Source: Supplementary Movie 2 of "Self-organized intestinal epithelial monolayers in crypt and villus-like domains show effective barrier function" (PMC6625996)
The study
The authors take cells from mouse small intestinal organoids, seed them on Matrigel-coated surfaces of different stiffness, and study how they grow and how stem and other cells are arranged.

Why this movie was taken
It follows live cultures after seeding, with stem cells tracked by their fluorescence. Organoids from Lgr5-EGFP-IRES-creERT2 mice were mildly digested into crypt pieces and seeded on a thin Matrigel film over a hard substrate. Single panel: grey is transmitted light (phase contrast; called bright field in the related figure), green is GFP expressed under the Lgr5 promoter, marking Lgr5+ intestinal stem cells; GFP-negative cells are seen only in grey. Epifluorescence microscope, 10x, 37 °C; the methods state one image every 5 min. The printed clock, read as hours:minutes:seconds, runs from 00:05:00 to 65:55:00. No scale bar is visible in the frames. The caption gives only the movie number; the crypt-piece identification comes from the text.

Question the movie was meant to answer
What do the seeded crypt pieces do over time on this substrate, and where are the GFP-positive and GFP-negative cells?

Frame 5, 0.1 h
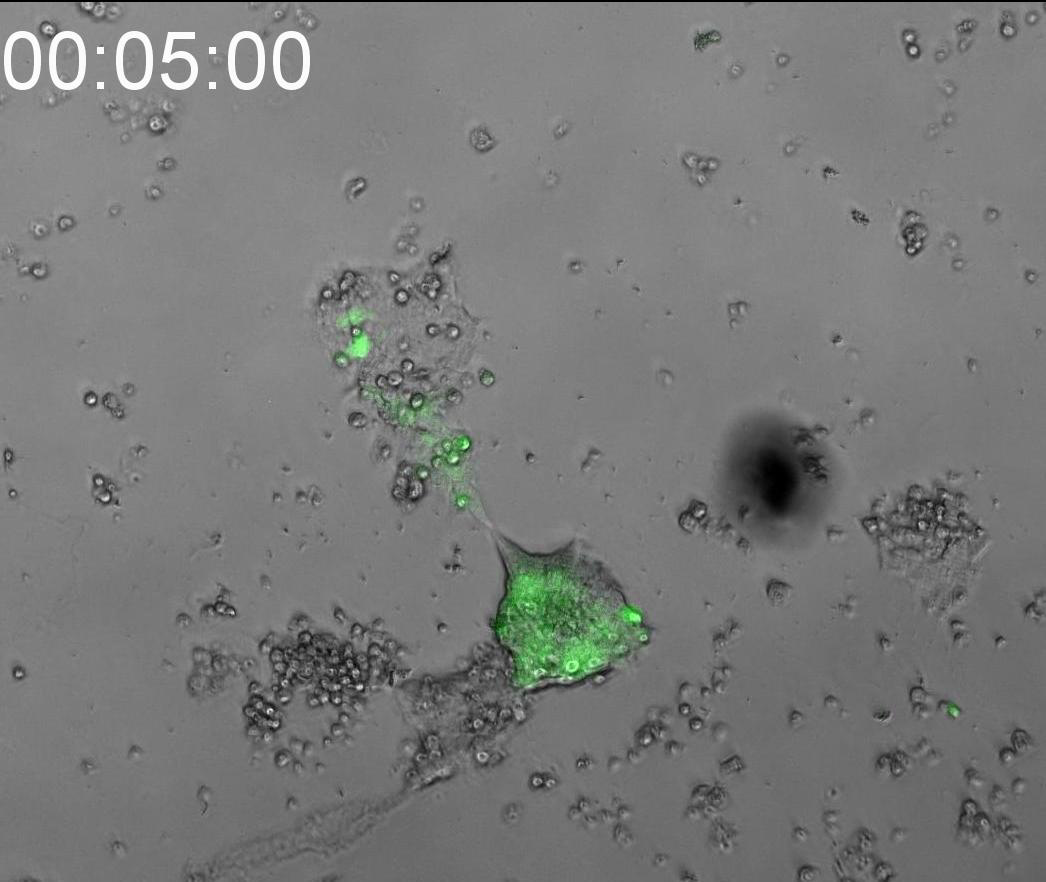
The mouse intestinal epithelium renews from crypts, where Lgr5+ stem cells sit among Paneth cells that, in vivo and in organoids, supply Wnt, Notch and EGF signals. Their progeny leave this niche, lose Lgr5, differentiate and are eventually shed. Here, crypt pieces lie on a thin Matrigel film over a hard base, so the cells get laminin-rich adhesion but no surrounding soft gel. The experiment asks whether a crypt-like arrangement of stem and differentiated cells can arise on a flat, stiff surface. GFP reports Lgr5 promoter activity, though the stable protein can linger in recent progeny.

The largest GFP-positive piece has already attached and partly spread, so seeding probably preceded the clock by some hours. Its cells stay packed in a thick, cohesive island, whose inward-curving edges between anchored corners suggest contractile tension, probably from actomyosin. A thin cellular strand links it to a flatter patch with sparse, weaker GFP and one brighter group. GFP-negative cells form a thin sheet against the island's other side, extending into a long tail, so the two populations are already partly segregated. The many rounded cells scattered or heaped around are probably unattached, dying or shed cells from the dissociation.

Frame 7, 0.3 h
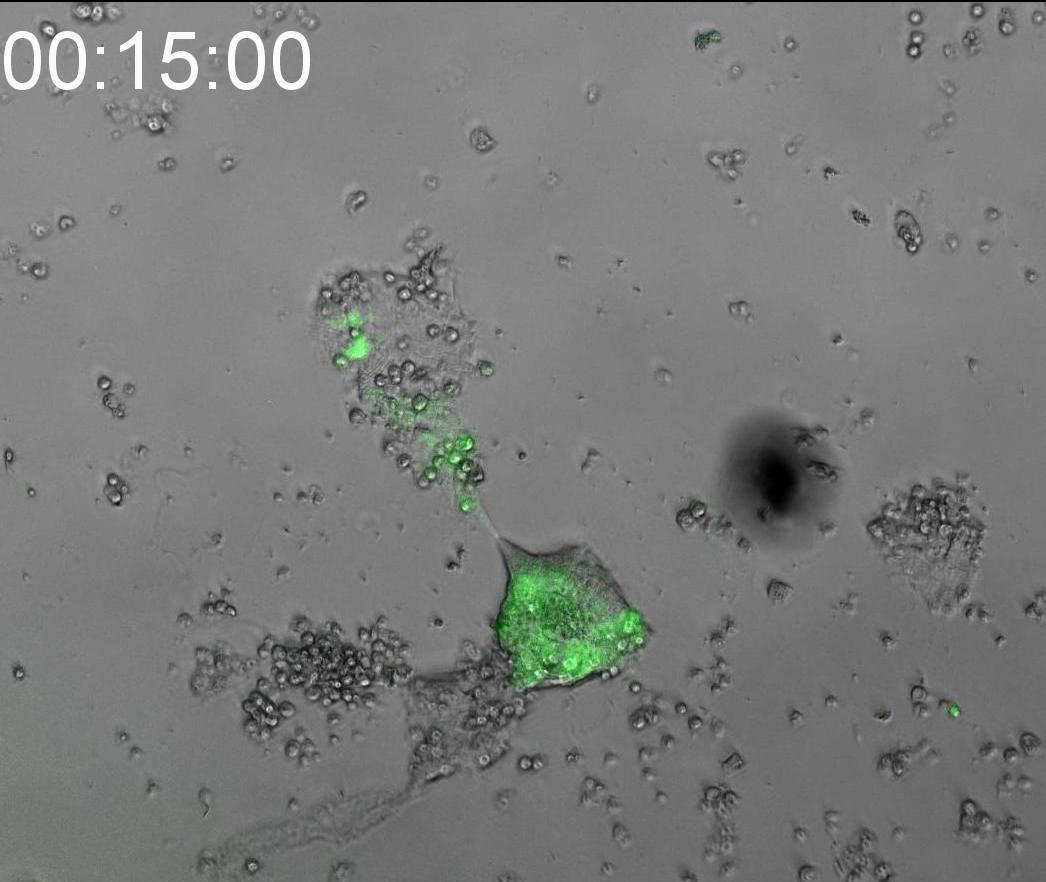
The GFP-positive island is remodelling its margin while keeping its overall arrangement. The pointed corner on its side facing the strand becomes blunter and the inward arch beside it shallower, step by step over ten minutes. That speed fits turnover of actin and adhesions at the edge: the anchored corner may be letting go, or thin protrusions may be broadening it. The strand to the sparser patch holds throughout, so tension, if present, has not broken it. At the opposite tip, the brightest GFP-positive cells shift and look more spread out, probably a local rearrangement, though slight focus changes could contribute.

The GFP pattern is otherwise unchanged, as expected: EGFP typically lasts many hours, so the reporter could hardly reveal loss of Lgr5 expression this quickly. Many rounded cells shift position, including a clump near the strand that loosens, which supports the view that they are weakly attached or floating. The GFP-negative sheet stays beside the island.

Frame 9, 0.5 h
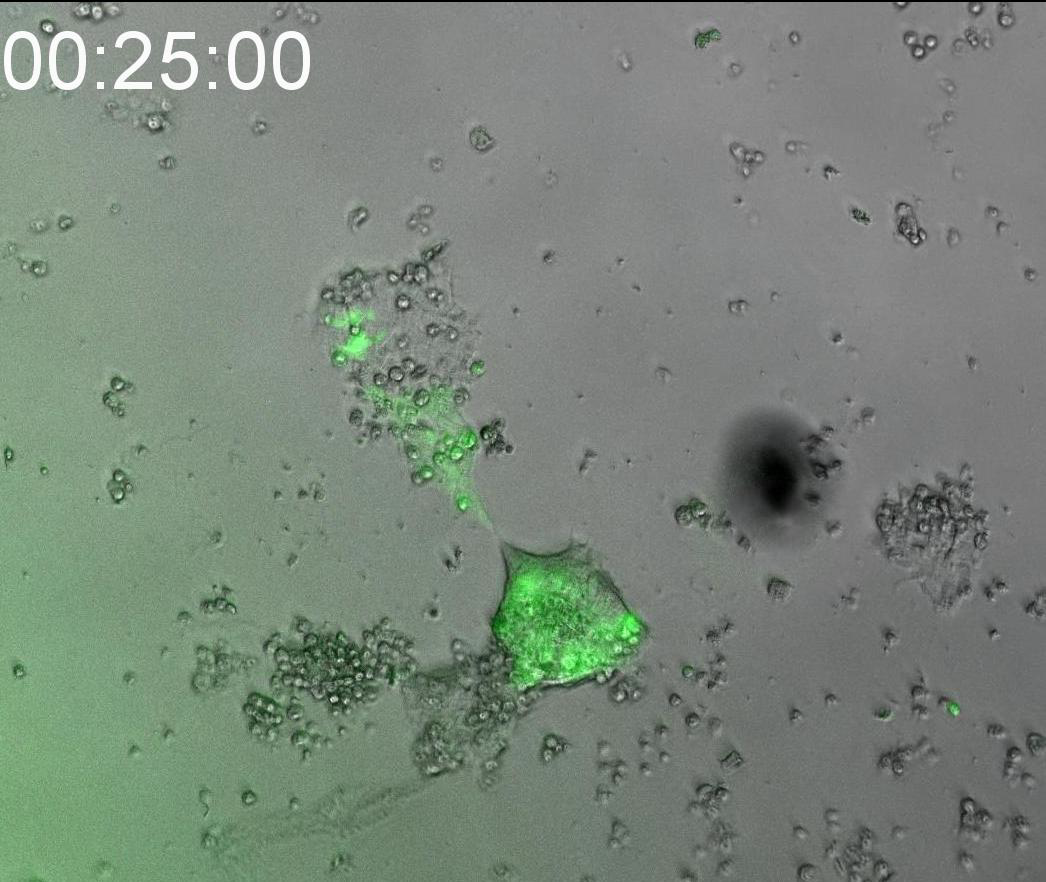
The GFP-negative sheet beside the island is drawing in where it joins its tail. Its taut, pointed corner is still present after five minutes, but by ten it has become a rounded, lumpier edge, while the tail remains as a fainter strip. A change this quick suggests local loss of adhesion followed by actomyosin recoil, though I cannot tell whether the tail has separated completely.

The GFP-positive island stays cohesive and linked to the sparser patch. Its margin again forms an inward arch ending in a small spiky corner, so the earlier blunting was probably part of a cycle of protrusion and retraction rather than lasting release of an anchor.

Stem-cell identity shows no credible change. A diffuse background haze now tints even cell-free areas, so faint signal over the rounded cells is not evidence of Lgr5 expression. GFP looks more continuous toward the strand as a rounded clump moves aside, probably because cells already there are uncovered or displayed more brightly.

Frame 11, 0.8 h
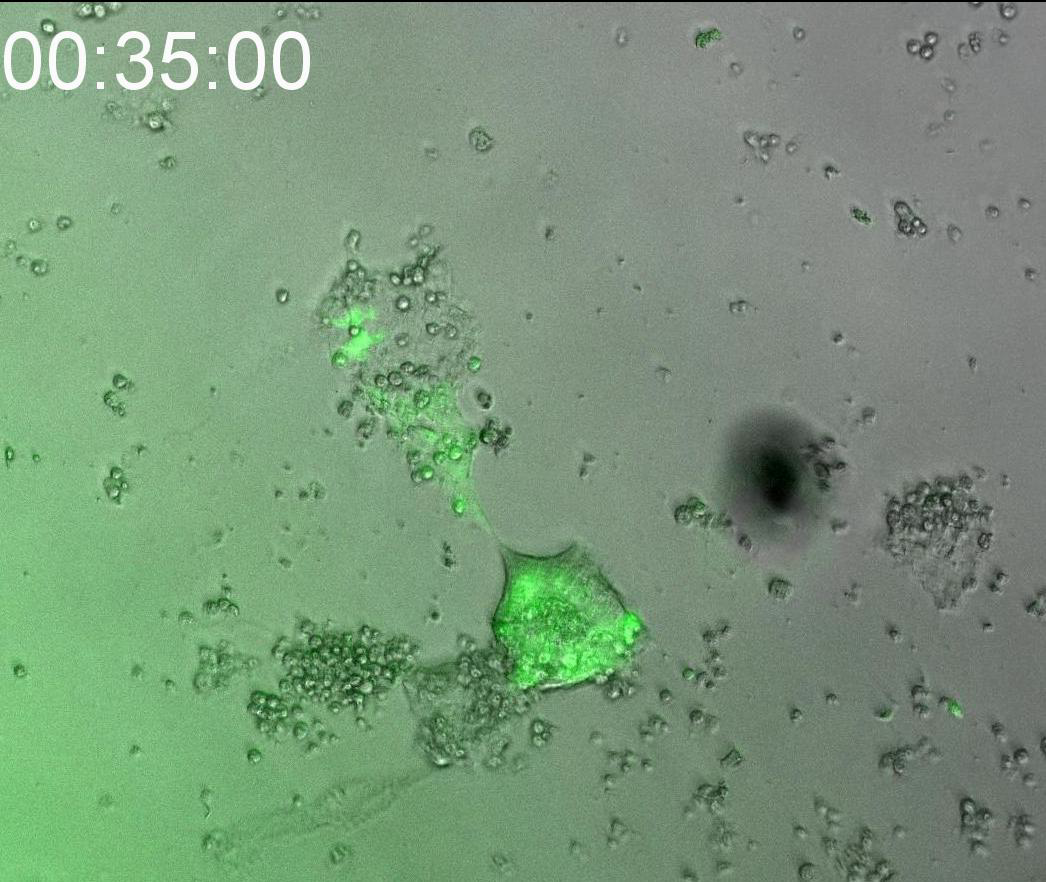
The GFP-positive island is holding its arrangement under what looks like steady tension, while the GFP-negative sheet keeps drawing in. The island keeps its two anchored corners with the smooth inward arch between them, and the strand still runs from one corner to the sparser patch. Persistence over ten minutes suggests that adhesion to the Matrigel and cell–cell junctions are balancing contraction, rather than the island actively advancing.

The sheet's broad, taut corner has not come back. Its end stays a rounded lump, a little closer to the island, and now meets the faint tail only through a narrow neck. The change since about 20 minutes is therefore a real local retraction, probably adhesions giving way to actomyosin tension, and not just loose cells hiding the edge. Rounded cells around the sheet and the neighbouring heap still shift, consistent with weak attachment.

GFP-positive cells remain concentrated in the island and parts of the linked patch. The spreading background haze prevents reading small intensity changes as altered Lgr5 expression.

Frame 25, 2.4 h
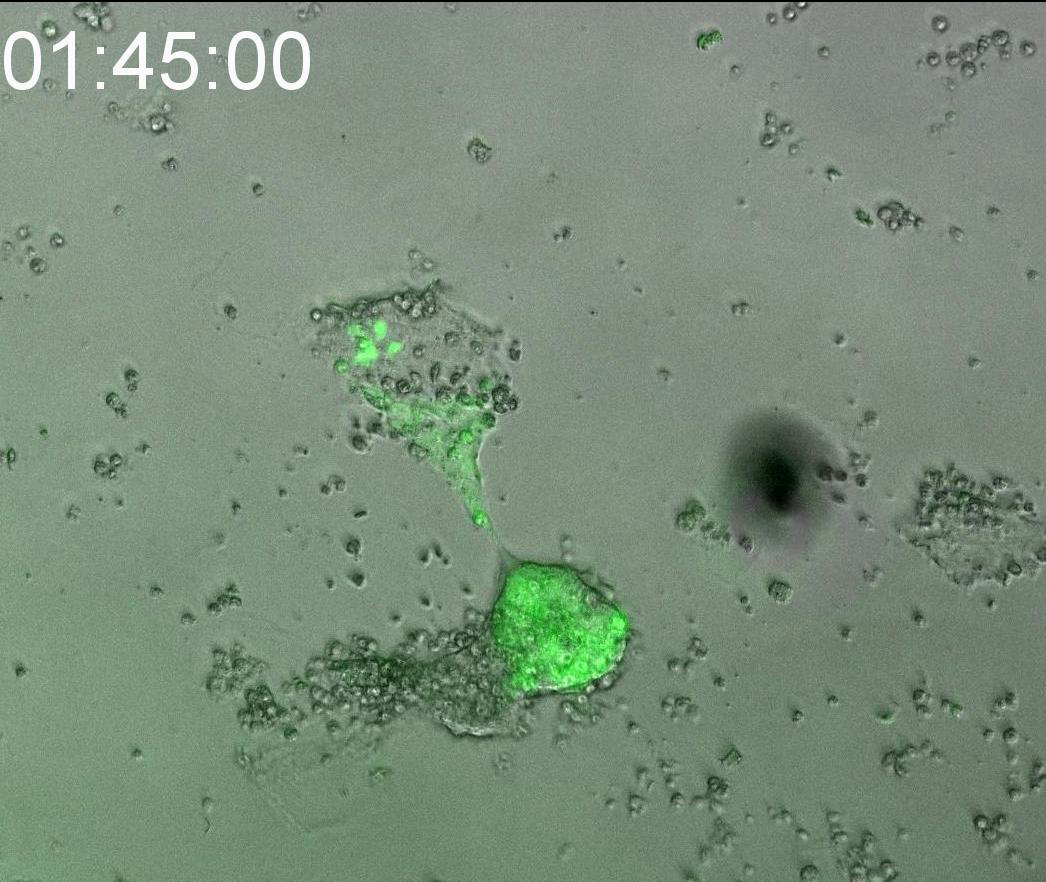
The GFP-positive island is contracting into a compact dome while other epithelium spreads. Over 70 minutes by the clock, its distal tip draws in. The arched margin facing the strand starts to retreat and flatten within the first half hour, and the corner away from the strand shrinks to a spike that is gone by the end. This suggests that adhesions gave way there step by step and that cell–cell cohesion and actomyosin tension now outweigh substrate adhesion. GFP looks more even, probably from compaction rather than new Lgr5 expression.

The strand fades almost from view between about 0:45 and 1:30, then runs clearly from the same corner again by 1:40. It probably thinned or left focus rather than broke, although a break and renewed contact cannot be excluded. The linked patch narrows toward it into a taut funnel, with a GFP-positive cell now nearer the island, while its far margin broadens into a smooth edge. Its brightest group resolves into separate cells, probably as the sheet flattens.

The GFP-negative sheet gradually pulls in its lower margin and parts from its fading tail. A separate GFP-negative piece flattens outward, so dense stem-rich and GFP-negative areas are behaving differently, though not uniformly. The background haze fades without biological meaning.

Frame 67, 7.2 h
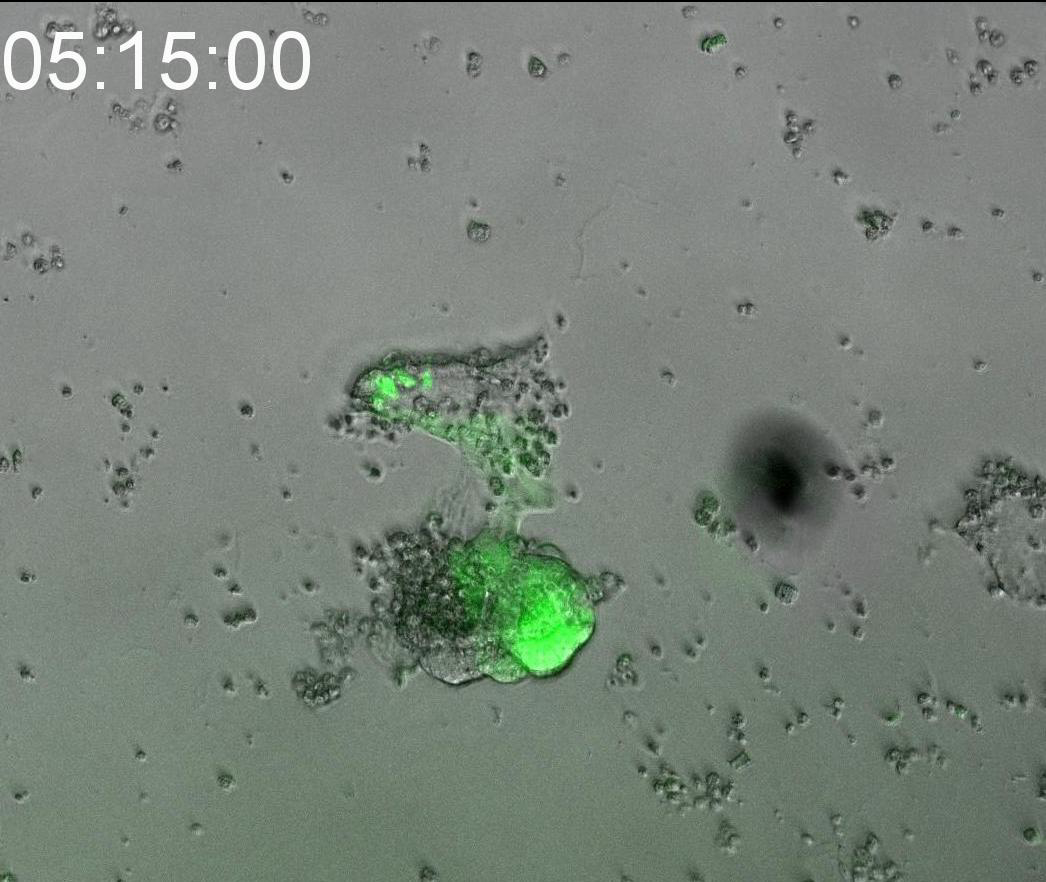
The stem-rich island and GFP-negative sheet are condensing into one thick, lobed mass over these three and a half hours. The sheet steadily withdraws its tail and heaps beside the island, yet the two populations stay side by side rather than mixing. Actomyosin contraction with strong cell–cell adhesion probably drives this. GFP concentrates in the lobe away from the sheet, gradually from about 2:15 on the clock. The brightest cells become nearly half again as bright, while the mass's summed GFP rises only about 15%. Because widefield fluorescence sums through depth, tighter stacking of GFP-positive cells explains this more simply than rising Lgr5 expression.

The linked patch is pulled toward the mass, and its strand shortens and thickens into a broad bridge of weakly GFP-positive cells with a thin lamella at its side, so cells there are probably moving and spreading, not just being stretched. The patch's far margin draws in and becomes concave, so the broadening I noted earlier did not last. Fine streaks beside the bridge may be retraction fibres or Matrigel strained by traction.

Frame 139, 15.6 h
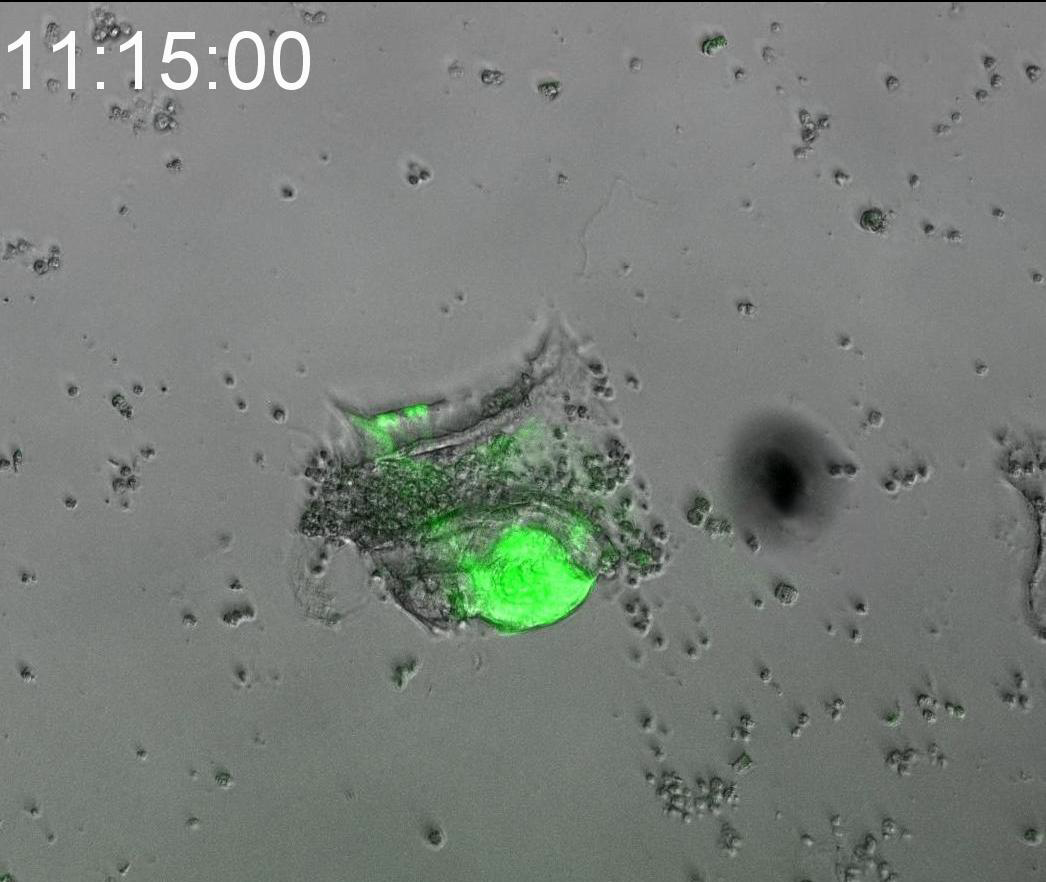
The two pieces have closed up into one continuous epithelium, with Lgr5-GFP-rich cells gathered at one side. Most of the joining happens between 6 and 7.5 h on the clock, when the gap beside the bridge fills as the patch and mass draw together. Contraction pulling through the bridge, aided by cells spreading across it, probably does this, with cadherin junctions then holding the new contact.

Over the same period a sharp cleft sets off the brightest stem-cell lobe, which then becomes a smooth, rounded dome while layers with weaker GFP arch over its inner side. This looks like epithelium folding around a compact stem-rich domain, though a lumen cannot be confirmed. GFP-negative cells remain mostly beside it.

Along the far edge, the patch becomes a thick band in which GFP-positive stripes span the full width between GFP-negative stretches. These are probably columnar cells seen side-on, stem cells alternating with other cells, perhaps Paneth cells. In the last hour or two, this edge stretches thin, pointed corners outward and arches between them, so adhesion and spreading are resuming while the core stays compact. Rounded, probably shed or dying, cells collect over the join.

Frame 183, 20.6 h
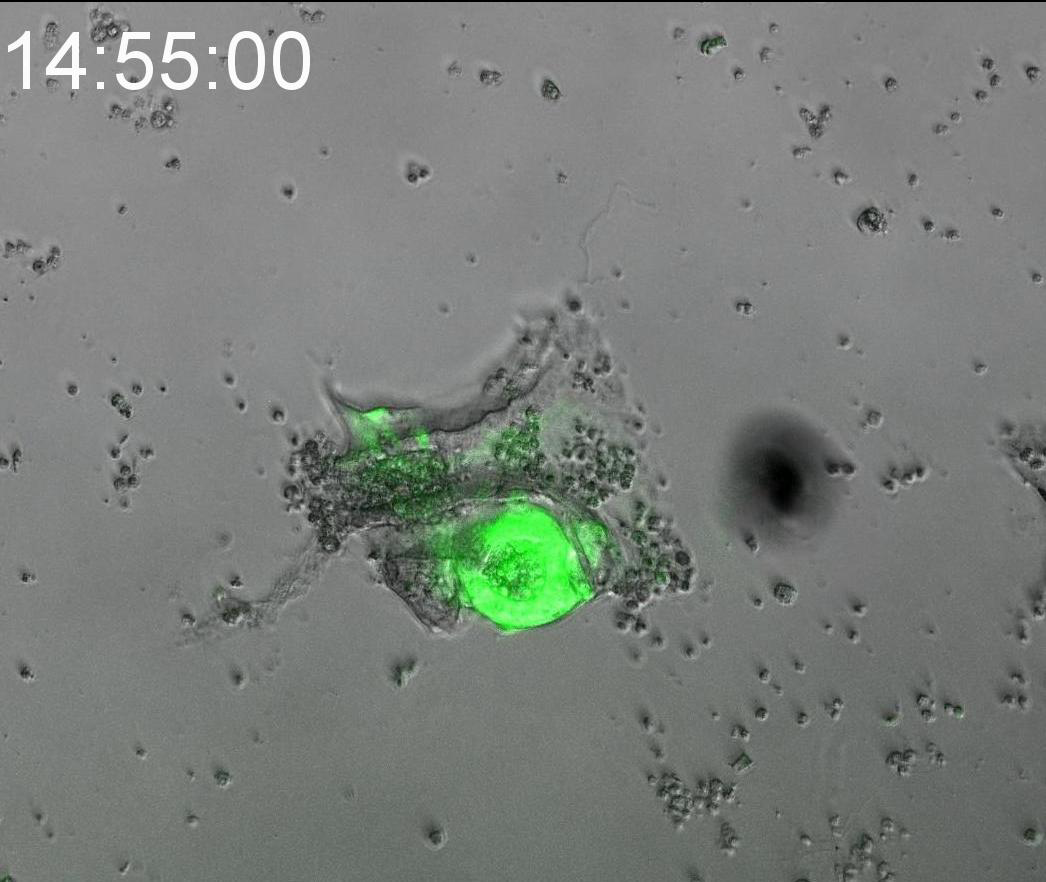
The Lgr5-GFP-rich lobe is probably organising from a solid-looking dome into a hollow, crypt- or cyst-like epithelium. Over nearly four hours its outline rounds up and GFP gradually resolves into a bright rim around a dimmer, granular centre. Polarised epithelial cells typically open such a space by secreting ions and water into it, and the granules could be shed cells trapped inside. A lumen is now better supported than before, but rounded cells lying over the dome could also mask its GFP. GFP-negative tissue still flanks the lobe rather than mixing with it.

The far band bows inward and loses its sharpest corner, so tension seems to be outpulling adhesion there. Its GFP stripes rearrange: one end cell shifts inward while the others gather toward the remaining anchored corner. Rounded cells pile up over the join and beside the lobe, consistent with ongoing shedding; their speckled GFP may be carried-over protein or autofluorescence. Late on, a faint strip reaches outward from the GFP-negative side, either a thin migrating cell or pulled matrix.

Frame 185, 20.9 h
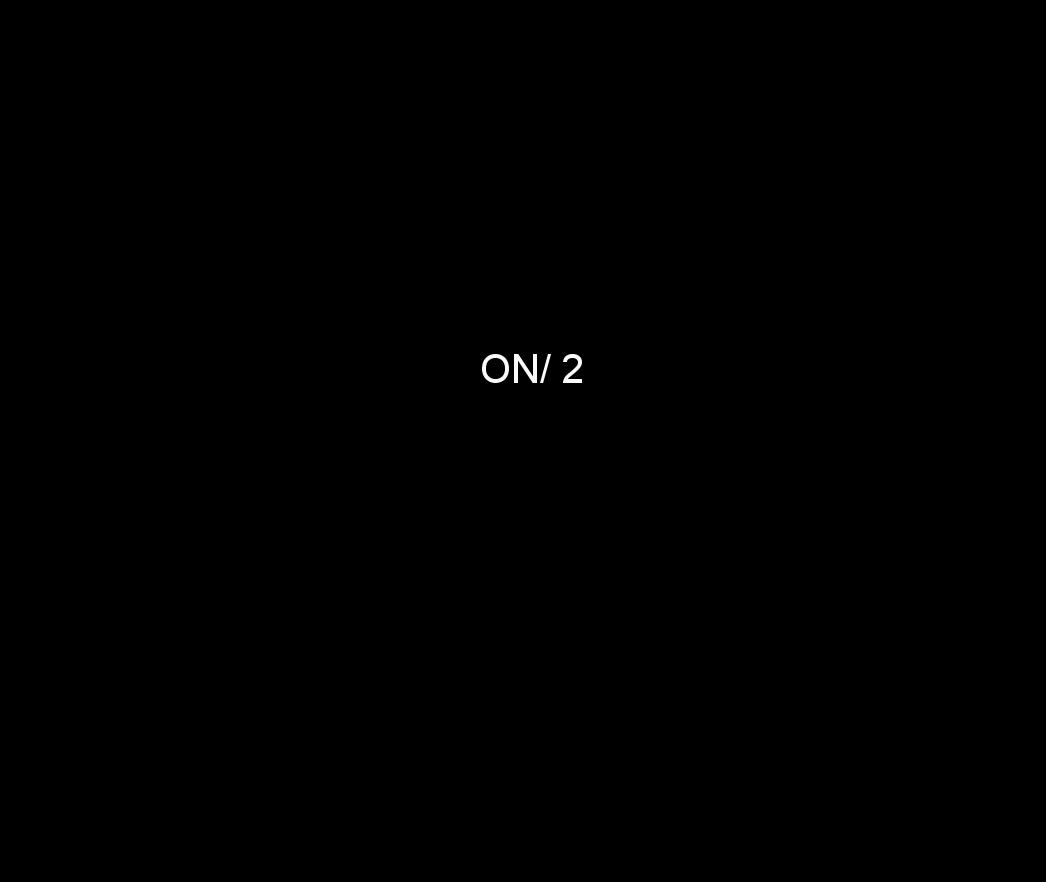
The epithelium did not visibly change in the last five minutes recorded, up to 15:00 on the clock. The stem-rich lobe keeps its bright Lgr5-GFP rim around the dim, granular centre, GFP-negative tissue still flanks it, and the far band stays bowed inward from its remaining anchored corner. This shows that the rim-and-centre pattern is not a momentary flicker, but five minutes is too short to tell a stable lumen from rounded cells lying over the dome. Small shifts among the rounded cells beside the lobe fit weak attachment.

The tissue is then hidden by a title card reading "ON/ 2", which probably introduces a second, perhaps overnight, recording; the blackout says nothing about the cells or their GFP. If recording paused here, any difference when the tissue returns could have built up unseen, and a change in brightness could reflect new imaging settings rather than altered Lgr5 expression.

